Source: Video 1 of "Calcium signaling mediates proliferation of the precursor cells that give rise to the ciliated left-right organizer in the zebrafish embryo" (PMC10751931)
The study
The authors work with living zebrafish embryos and test which signalling pathways affect division of the dorsal forerunner cells, precursors of Kupffer's vesicle, the ciliated left-right organizer. To film calcium they made a new transgenic line, Tg(act2b:GCaMP6f), carrying a fast calcium sensor in all cells.

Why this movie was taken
It is part of checking the new line in a structure known to need dynamic calcium signals, here the embryonic heart. No drug treatment is mentioned. It is a single-panel confocal optical section. Colour shows GCaMP6f fluorescence (brighter when calcium rises) in the 16-colors lookup table: black and blue are low; green, yellow and red are progressively higher. Because this is one optical section, tissue moving into or out of the plane can also change brightness. The file has 62 frames; embryo age, orientation, frame interval and scale are not given.

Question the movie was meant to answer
Does the GCaMP6f signal change over time in the heart, and if so, where and when?

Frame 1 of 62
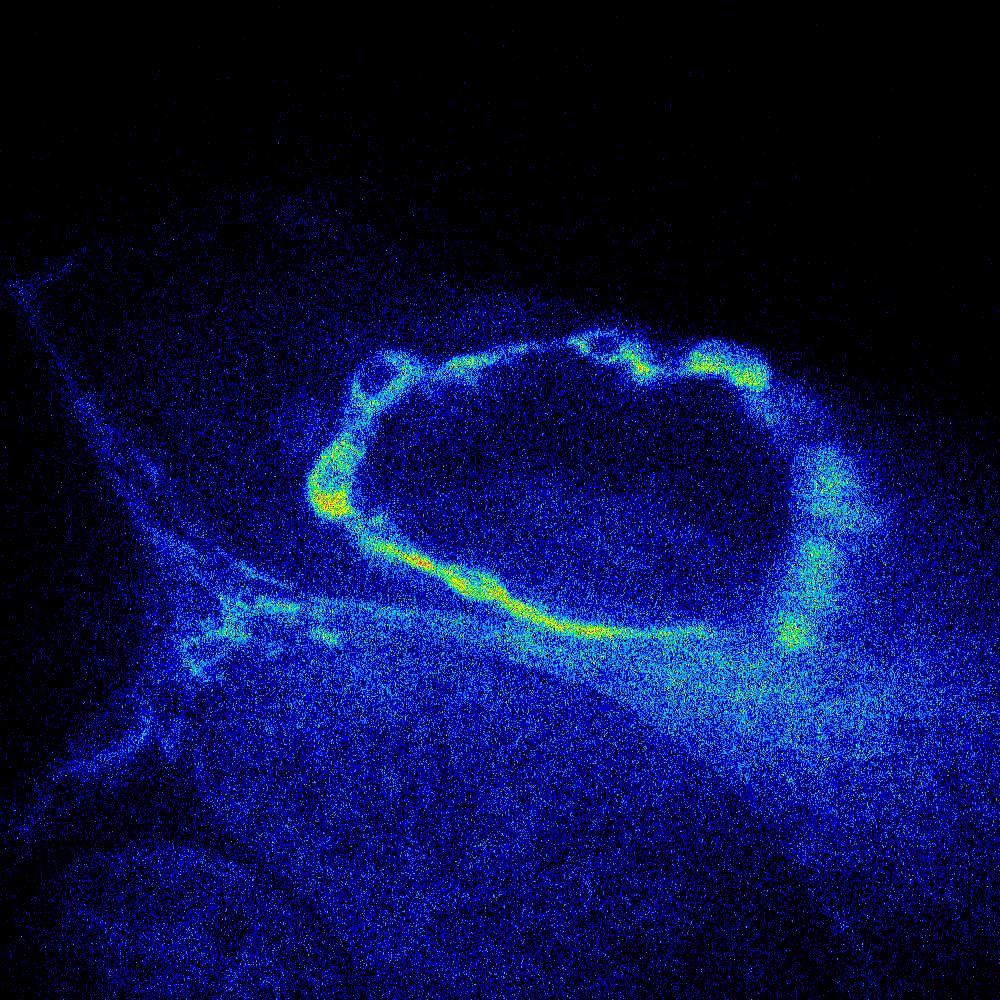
The embryonic zebrafish heart is a muscular tube that is dividing into an atrium and a ventricle. Here one chamber is cut in optical section, so its thin wall forms a closed ring around a dark, blood-filled lumen. From other work, this wall is one or a few layers of cardiomyocytes lined by endocardium. Each beat starts in pacemaker cells at the inflow; the action potential passes from cell to cell through gap junctions, opens L-type calcium channels, and the calcium that enters makes the myofibrils shorten. Calcium is then pumped back into stores or out of the cell, and the muscle relaxes. The movie tests whether GCaMP6f follows this cycle.

The chamber is wide open now, which would fit a filled or filling heart, but one frame cannot give the phase. GCaMP6f is uneven along the wall: strongest along the side next to the deeper tissue and in clusters of bulging cells, weaker in the thin stretches between them. Some of these cells probably hold more calcium, but reporter level, wall thickness and an oblique cut, likely at the blurred end, could give the same pattern. Because every cell carries the sensor, the dim surrounding tissue offers a non-cardiac comparison. Which chamber this is remains unclear.

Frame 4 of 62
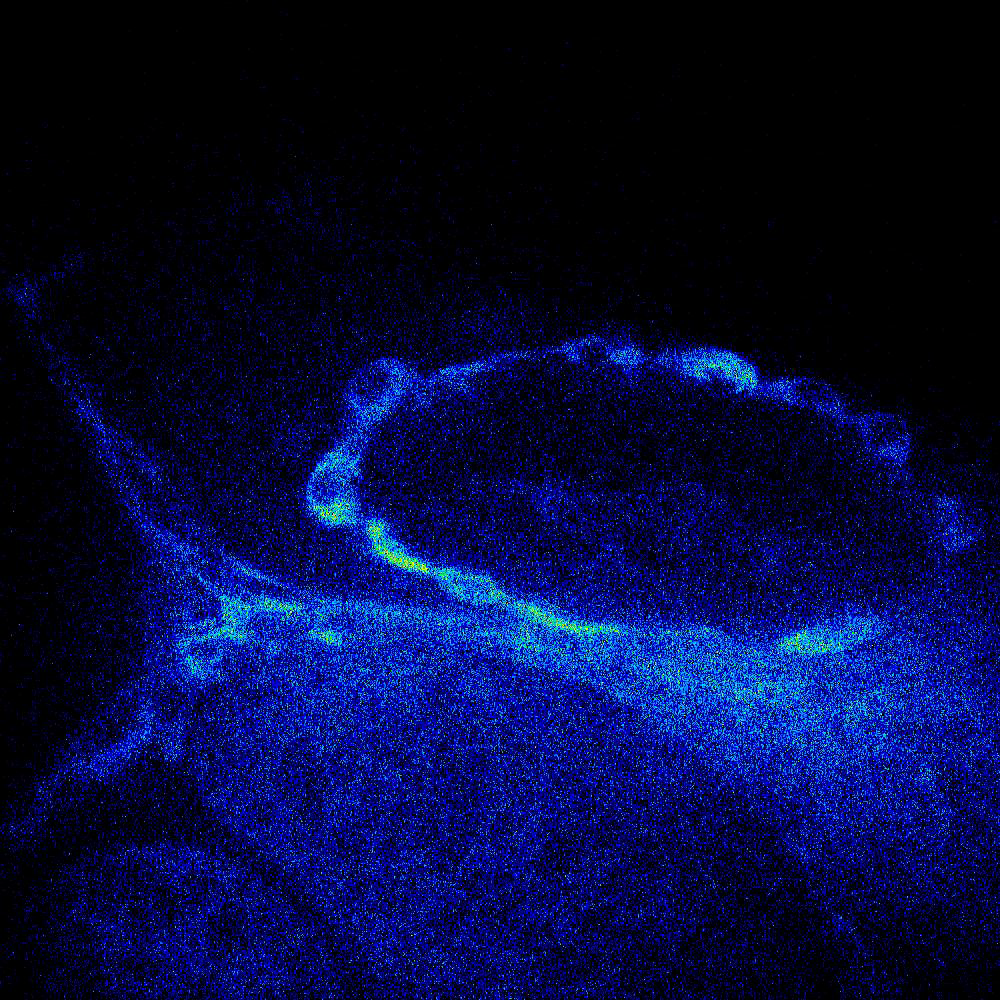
The chamber is relaxing and filling while calcium falls in its wall. Its far end moves outward by less at each of the three steps, lengthening the lumen as filling slows, and GCaMP6f dims around most of the ring. At the opposite end, the same bulging cells keep nearly the same place and outline yet lose almost half their signal, so a focus shift is an unlikely explanation there. The non-cardiac cells beside the heart lose only a few per cent, which argues against bleaching.

Underneath, SERCA is probably returning calcium to the stores and the sodium-calcium exchanger expelling it, so the myofibrils release tension and incoming blood stretches the wall. The sensor lags, so true calcium may have fallen earlier.

At the far end, the wall thins and passes through the plane, so its larger loss of signal, and the gap now there, cannot be read as calcium alone. Frame 1 was therefore partway through filling, not full. Some patches stay brightest as everything fades, so reporter level or wall thickness probably contributes to the unevenness.

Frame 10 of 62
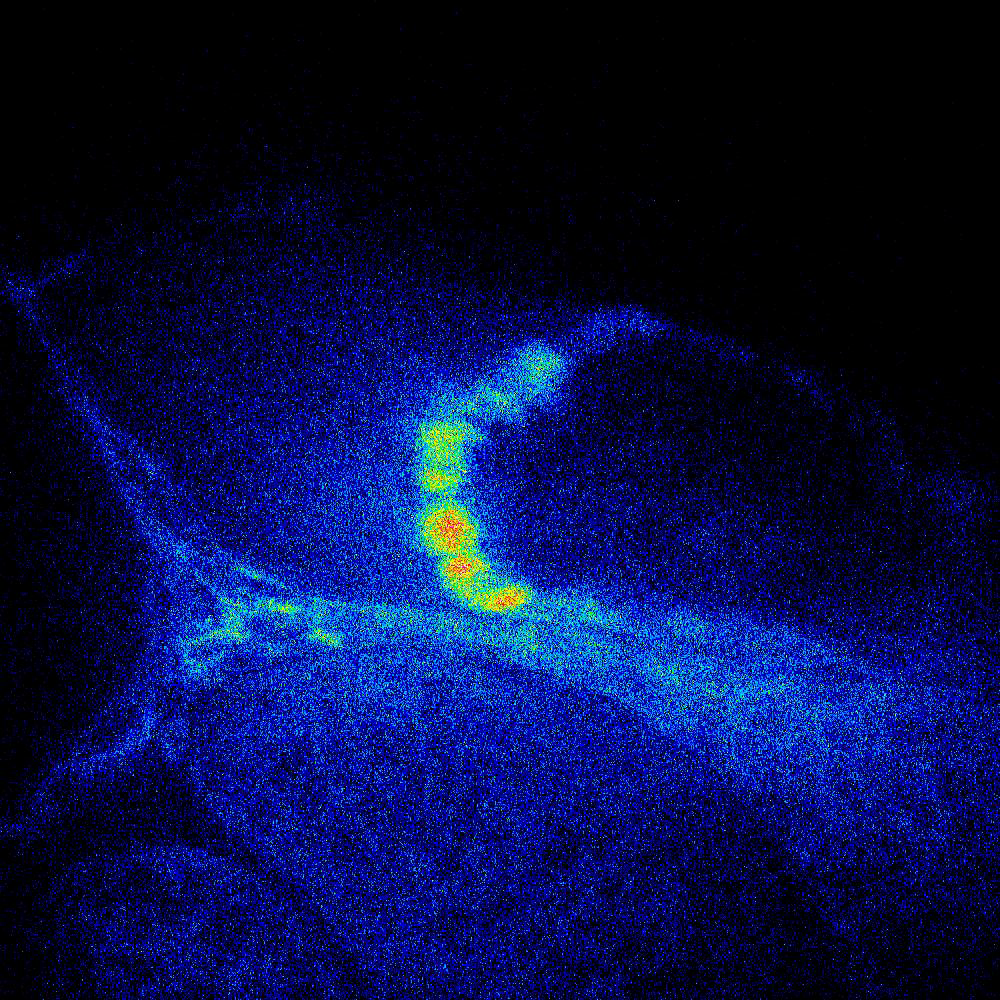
The chamber passes from relaxation into a new contraction, which begins at the end with the bulging cells. At first the same cells keep dimming in place, extending the calcium decline. Their outlines then give way to a smooth, thin wall, so the plane now cuts other cells or the wall has been stretched, and the low point cannot be timed exactly. Haze fills the space outside this end before the wall itself brightens much, while the outer wall bows outward. Next this end moves sharply into the lumen as GCaMP6f climbs to its highest level so far in a row of rounded cells.

Depolarised cardiomyocytes are probably admitting calcium through L-type channels, shortening and thickening. The earlier haze may come from an upstream chamber active out of focus. It also spills onto neighbouring non-cardiac tissue, which gains roughly a quarter without its cell outlines sharpening, so nearby brightness is not a steady baseline. The wall more than doubles in one step after the haze has peaked, which haze cannot explain; that favours a real calcium rise, although plane movement adds to it.

The far wall remains dim and open, consistent with activation spreading from this end, though spread itself is not yet visible.

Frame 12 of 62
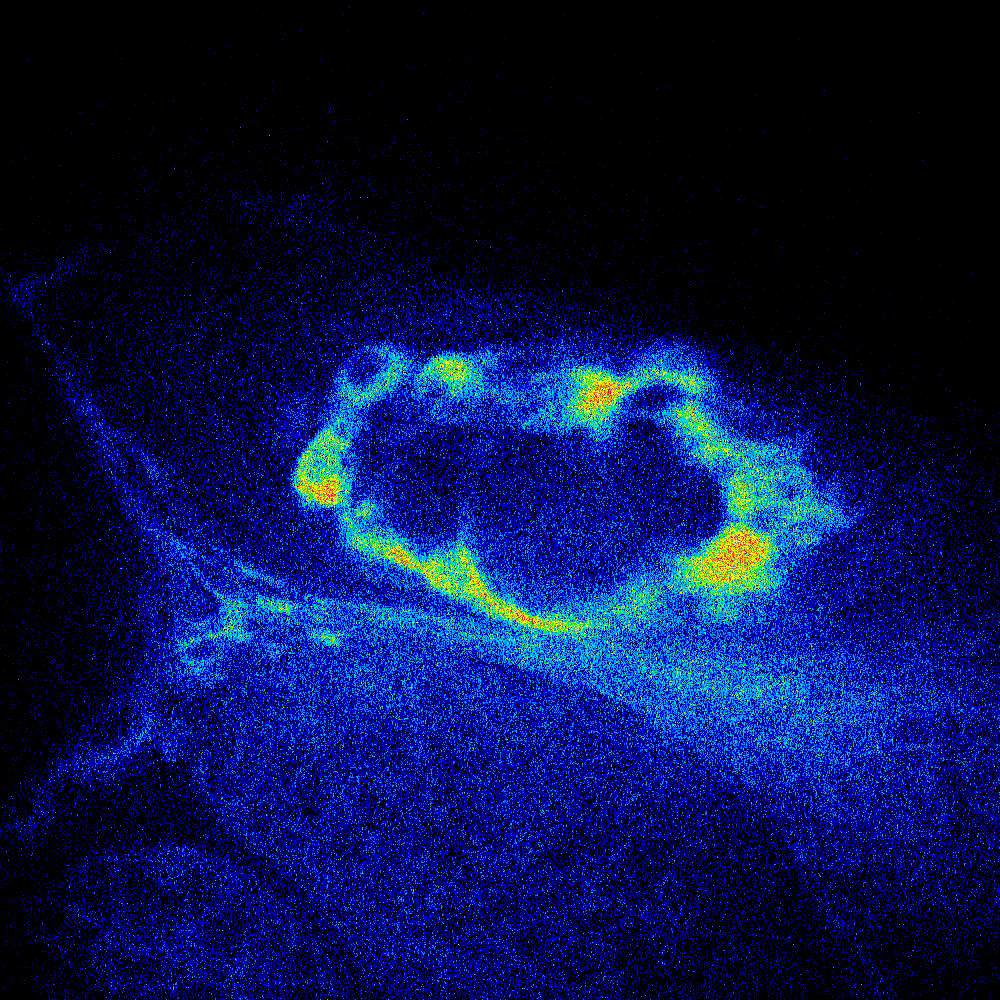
Activation now reaches the far end of the chamber, so the spread suspected earlier becomes visible. GCaMP6f first peaks in the near-end cells and rises along the wall next to the deeper tissue, while the far outer wall stays dim. Cell outlines already show there, so missing the plane does not fully explain the dimness. In the next step that wall brightens, thickens and pulls inward, shortening the lumen, as the near end fades from its peak and appears to move back outward.

Depolarisation is probably passing through gap junctions, with each region admitting calcium and then shortening; the near end may already be clearing its calcium. This order would push blood toward the far end if that is the outflow, which the frames cannot show.

The near-end reading is weaker: extra cells appear outside its wall before it seems to shift, so the plane may now cut different cells. The haze and the non-cardiac cells it reached are already dimming as the far wall brightens, so that rise belongs to the heart wall.

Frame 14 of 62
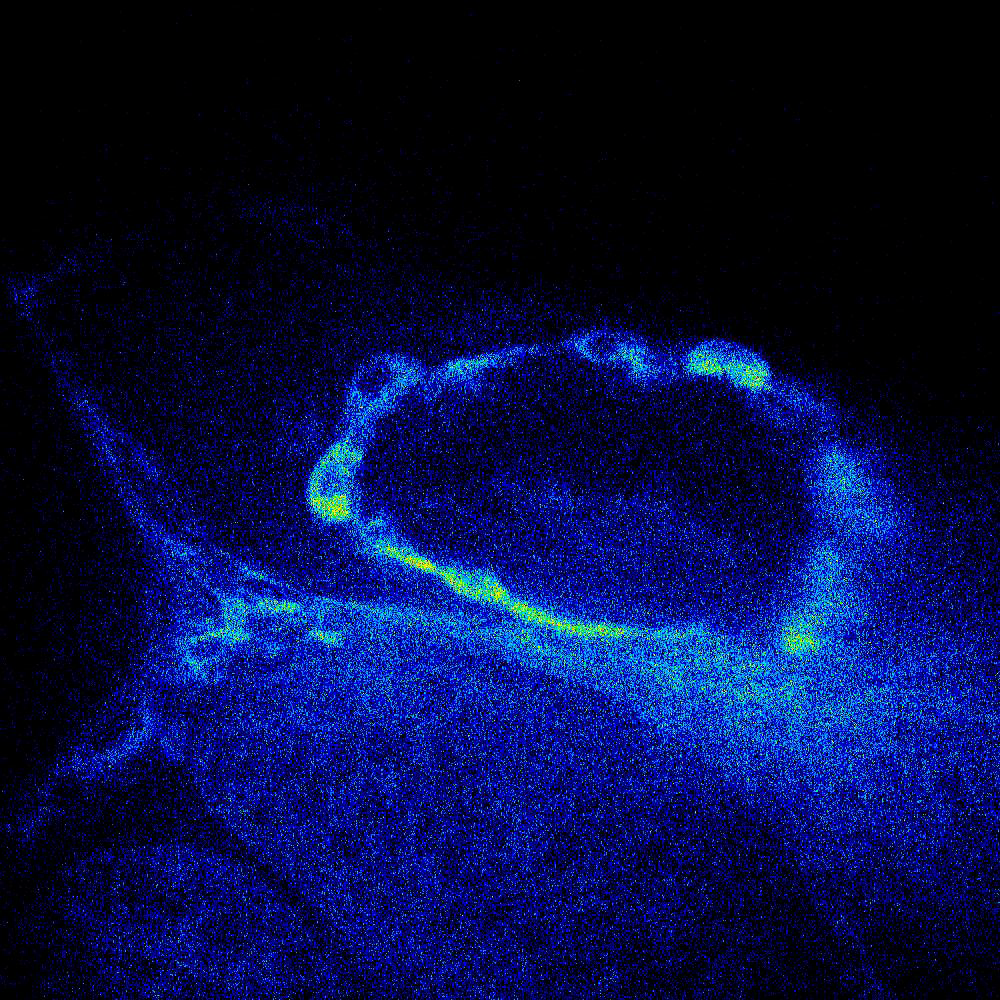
The chamber leaves contraction and refills as calcium falls around its whole wall, the second such decline in the movie. GCaMP6f drops most in the first step, including in the bulging near-end cells, which dim almost in place with their outlines preserved. The far end moves outward in both steps, but farther in the second, after the largest loss of signal. The puckered cells of the outer wall spread into a thinner, smoother layer, and the inward fold beside the deeper tissue flattens.

Calcium removal is therefore probably leading relaxation: as calcium leaves troponin, cross-bridges detach, and blood pressure and elastic recoil can stretch the wall. The glow around the heart fades too, while neighbouring non-cardiac cells hold their signal, so bleaching is unlikely.

The far end blurs and develops gaps, so plane movement and thinning exaggerate its dimming. The wall beside the deeper tissue stays brightest, again suggesting that thickness or reporter level shapes the resting pattern.

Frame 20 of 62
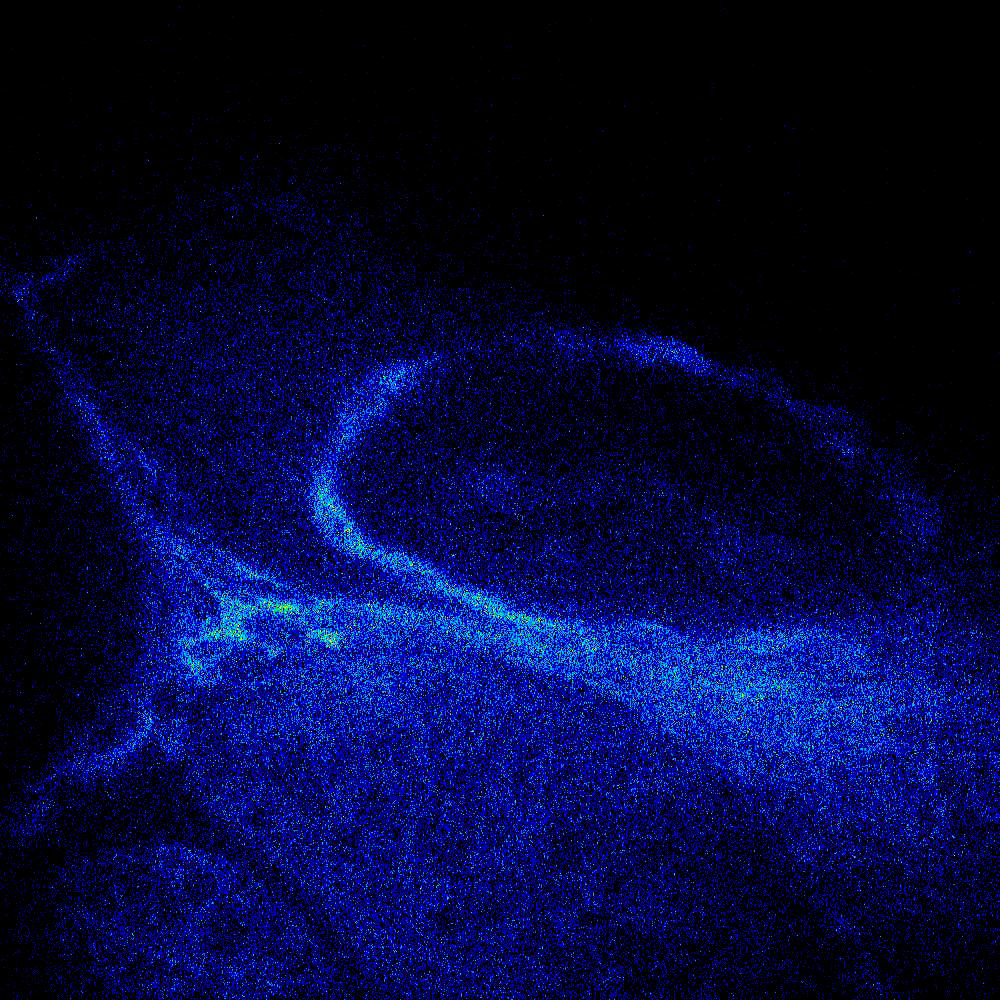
The chamber completes most of its filling while calcium continues to fall towards a resting level. The far end moves outward fast at first, then slows, yet GCaMP6f keeps dimming after the lumen has almost stopped growing. A recognisable pair of cells in the outer wall fades step by step, nearly in place, and non-cardiac cells beside the heart hold their signal. The late decline is therefore hard to blame on motion or bleaching. SERCA and the sodium-calcium exchanger are probably still clearing calcium, though slow release from the sensor could lengthen the tail.

In the last two steps, the bulging near-end cells blur and give way to a smooth wall, as they did before the previous contraction. This recurrence suggests that the beat itself carries different tissue into the plane, perhaps through movement of the neighbouring chamber. The near-end wall and the haze outside it brighten slightly at the end, possibly an early new activation, but the plane change prevents a firm reading.

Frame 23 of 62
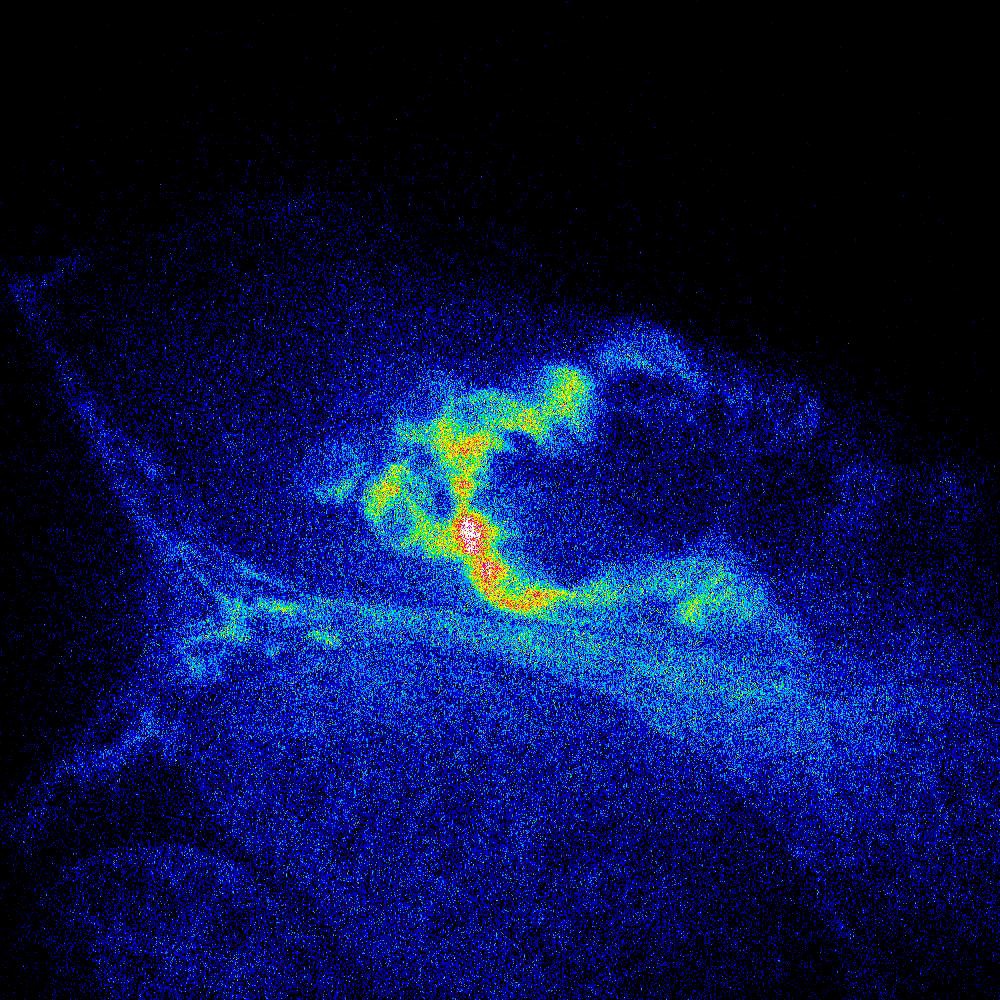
A second beat starts at the near end and spreads. The haze outside this end grows first and peaks while the near-end wall is only modestly brighter, so the slight brightening at frame 20 may have been glow from an upstream chamber more than activation of this wall. The wall then rounds into a row of bright cells as it moves inward, brightest beside the deeper tissue. Next those cells reach about the same peak as at frame 11, neighbouring outer-wall cells brighten, and the wall beside the deeper tissue lights up farther along while pulling inward. Haze and the non-cardiac cells it reaches are already fading by then, so the wall's climb is its own.

The row of rounded cells appeared about twelve frames ago too, so this is probably one heartbeat. Calcium climbs in about three frames but took many more to fall, as expected if channels admit it faster than pumps clear it.

The far outer wall puckers while still dim; neighbours may be pulling it, or the sensor may lag. A bright loop of cells outside the near end again enters the plane, perhaps part of the junction with the neighbouring chamber, so some of this local gain reflects motion.

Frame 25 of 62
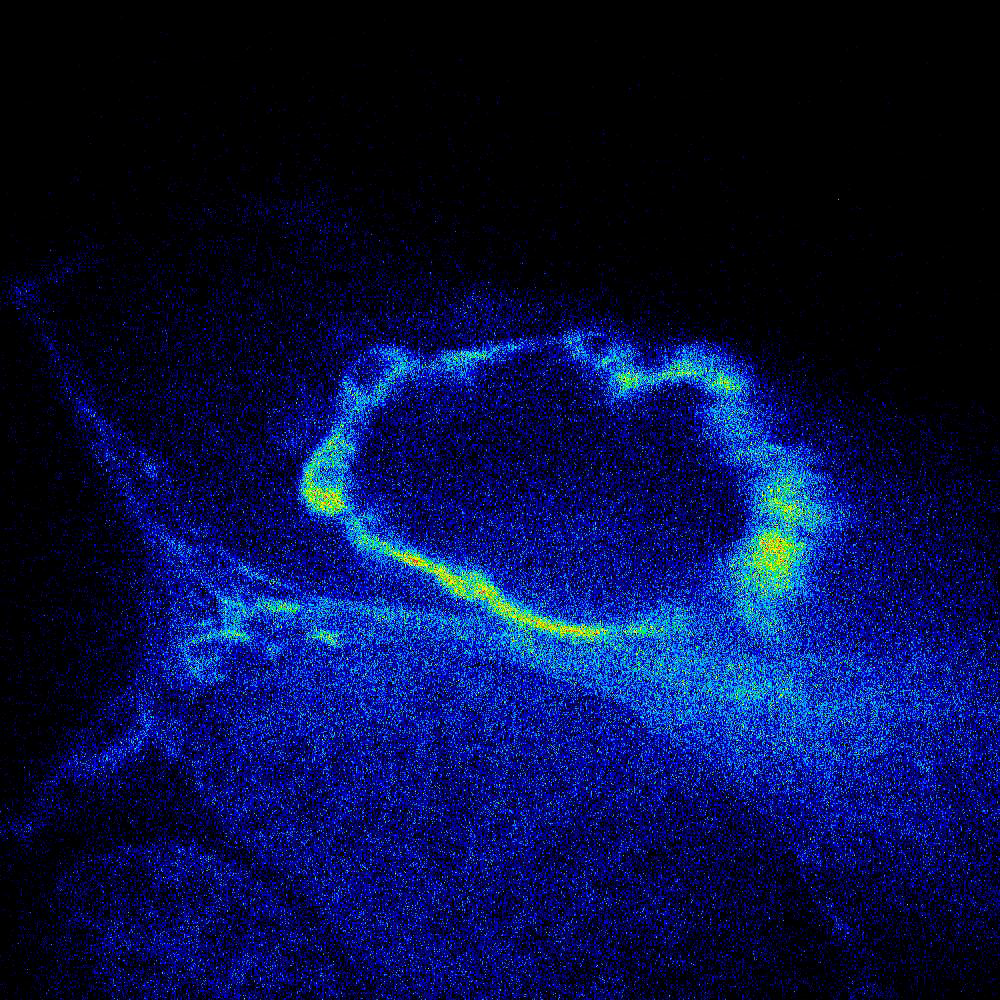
The second beat completes its passage along the chamber and turns to relaxation, following the same order as the first beat, about twelve frames earlier. In the first step the far wall brightens, thickens and pulls inward, one step after the near-end peak. GCaMP6f then falls around the ring, the outer wall thins and smooths, and the far end starts back outward. This repetition supports a real calcium wave, probably carried through gap junctions, followed by SERCA and exchanger clearance; the haze and the non-cardiac cells under it only dim meanwhile, so they cannot supply the far-wall rise.

The loop outside the near end now forms the chamber's end wall, so it is better read as this chamber's wall than as the junction I suggested. Where the brightest cells stood, only a faint strand crosses the lumen, then it too is gone. Those cells probably belonged to an infolded or differently cut wall, so neither their fading nor the near end's apparent outward jump measures calcium decline or filling cleanly. The far-end sequence is firmer evidence.

